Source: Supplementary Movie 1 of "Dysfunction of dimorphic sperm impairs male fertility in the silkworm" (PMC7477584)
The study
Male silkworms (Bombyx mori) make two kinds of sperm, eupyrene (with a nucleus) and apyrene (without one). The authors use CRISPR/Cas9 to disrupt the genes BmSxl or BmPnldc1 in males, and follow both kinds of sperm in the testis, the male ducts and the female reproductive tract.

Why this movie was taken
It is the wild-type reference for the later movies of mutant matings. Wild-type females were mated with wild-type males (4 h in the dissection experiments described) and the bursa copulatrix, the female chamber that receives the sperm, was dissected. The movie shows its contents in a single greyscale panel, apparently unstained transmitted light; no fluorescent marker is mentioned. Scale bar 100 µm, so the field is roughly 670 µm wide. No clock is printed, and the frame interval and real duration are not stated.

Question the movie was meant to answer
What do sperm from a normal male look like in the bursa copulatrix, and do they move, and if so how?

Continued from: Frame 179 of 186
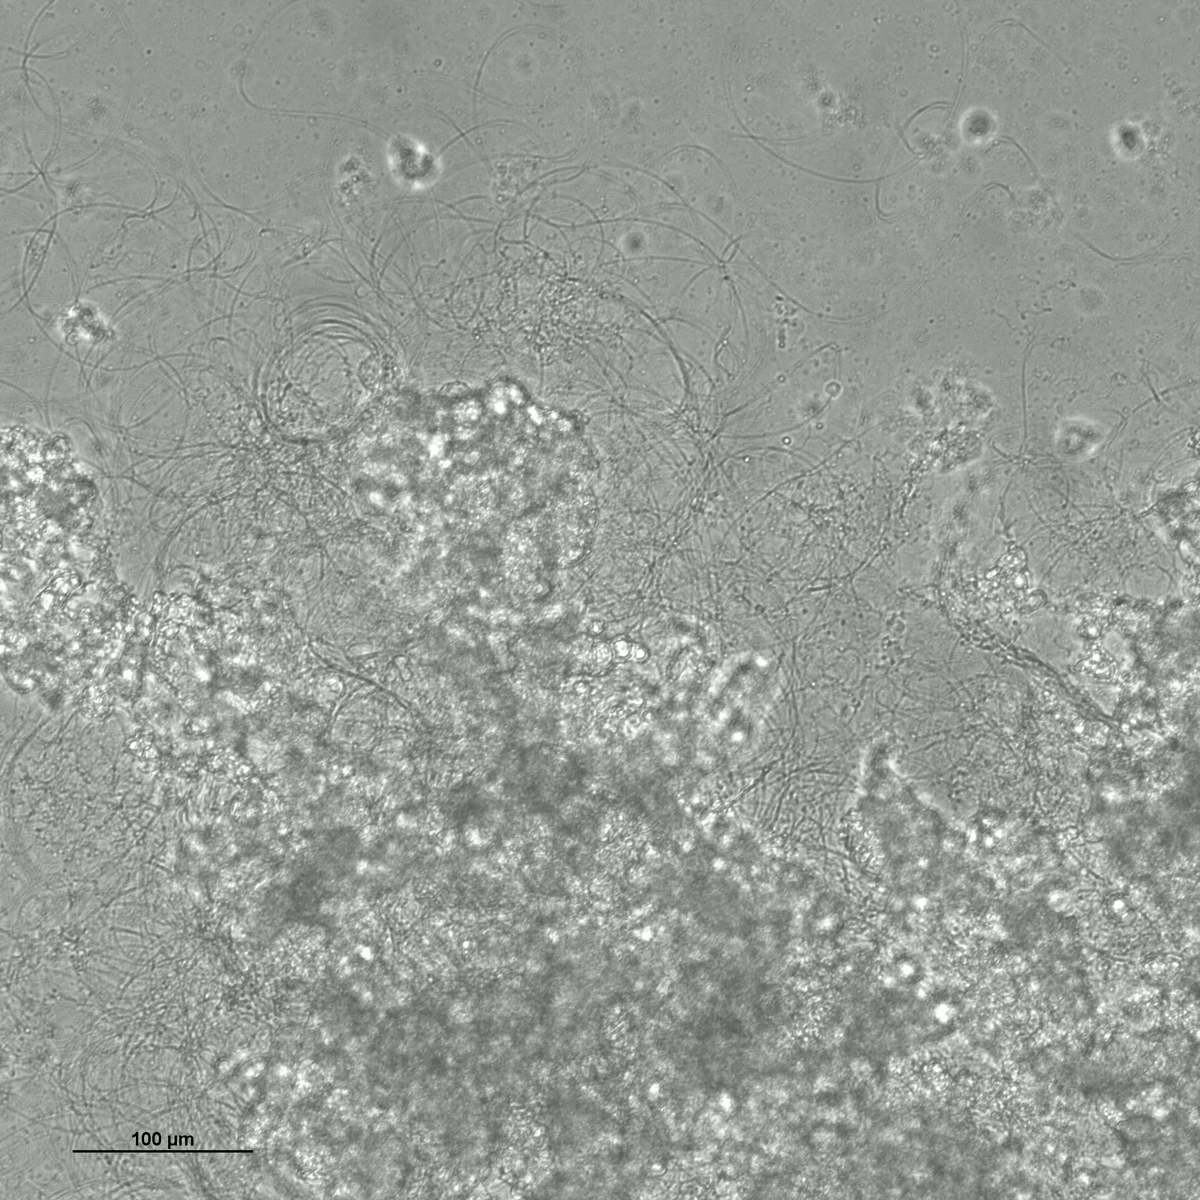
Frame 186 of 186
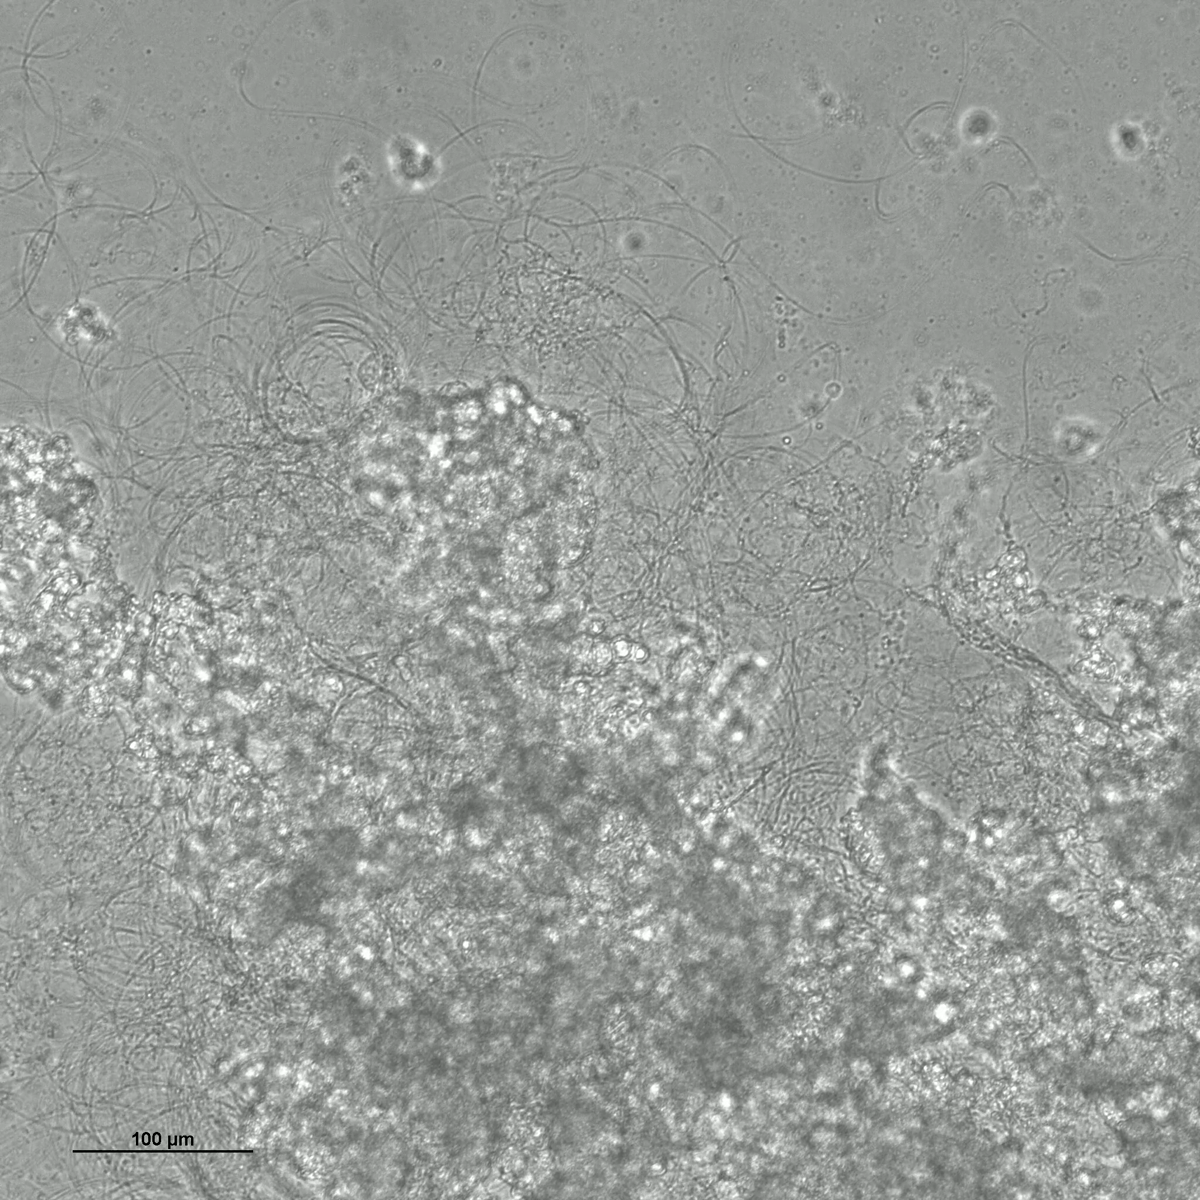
The motile sperm are still bending when the movie ends, and the change from image to image in the meshes is about the same as at the start, so the ejaculate shows no sign of running down over the recorded period. Beside the granular material below the cord the thin filaments remain a loose mesh, and the fan keeps its layout.

At the border of the open fluid beyond the cord, the thin sperm goes from a zigzag to a rounder bend with a hooked end. With few neighbours to push it, active flagellar bending is likely there.

The coil, cord and smooth arcs barely change. This wild-type reference therefore shows thin sperm bending vigorously in place among smooth arcs that hardly move, without visible net travel. Nothing is stained, but in the companion movies the smooth form is still after mating with ∆BmSxl males and the thin form writhes after mating with ∆BmPnldc1 males. Apyrene sperm are therefore the probable source of the movement.

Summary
In the mated female's bursa copulatrix, separate sperm of two forms lie among seminal secretions. Thicker, smooth filaments form wide arcs, some nested in a coil about 40 µm in radius. Over frames 1–186 they shift by no more than about 3 µm. Thinner filaments with bends roughly 10 µm across change shape throughout, in the meshes around the clumps and singly in the open fluid, while clumps, globules and the thick cord hold position. This favours active flagellar bending, driven by axonemal dynein, over bulk flow, although tangled neighbours may be pushed passively.

Sperm beside the cord line up and separate several times (around frames 19, 52 and 97–115), no more strongly than thin sperm elsewhere, so chance overlap can explain it. A fan of thicker filaments keeps its base. Movement is as strong at the end as at the start, so dyneins still had ATP. In other silkworm work, seminal proteases activate apyrene sperm (PMC10926456), whose thrashing is thought to stir the ejaculate. No real times are available; about half the frames repeat the previous picture, leaving about 100 distinct images.

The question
Largely answered. Wild-type sperm in the bursa are long, hair-thin filaments, mostly separate: smooth arcs that hardly move, and thin, tightly bent ones that writhe in place (frames 1–9 onward). Thin sperm lying alone beside a globule keep changing shape (frames 7–186), the best evidence for active beating. No sperm visibly travels away. Nuclei are unlabelled, so type is inferred. In the companion bursa movie with ∆BmSxl males, which lack normal apyrene sperm, arcs are almost motionless. With ∆BmPnldc1 males, whose eupyrene sperm fail, thin filaments writhe and long arcs are not seen. The movers are therefore probably apyrene and the still arcs eupyrene. Beat frequency and speed cannot be given, because the frame interval is unknown.

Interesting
Movement follows sperm form, not crowding: a thin sperm bends freely beside a smooth arc that stays put in the same fluid (frames 1–186). I am confident of the contrast and fairly confident of the types. The arcs may be immotile at this stage, slow, or stuck to the glass. Other work describes eupyrene sperm as slower and later to move (PMC10926456). A live DNA dye, non-stick chambers and later dissections would separate these.

The smooth sperm nest into a coil that keeps its arcs throughout while thin sperm and granules move inside it (frames 1–186). It may be a dissociated bundle that stayed coiled, or sperm wound up by stirring; this is speculative. Filming from the moment bundles open would show which.

Thin sperm beat without leaving. They may be tethered by the secretion or may simply swim poorly under a coverslip; the movie does not decide. Gently digesting the secretion, or filming in a viscous medium, would test whether they then swim free.

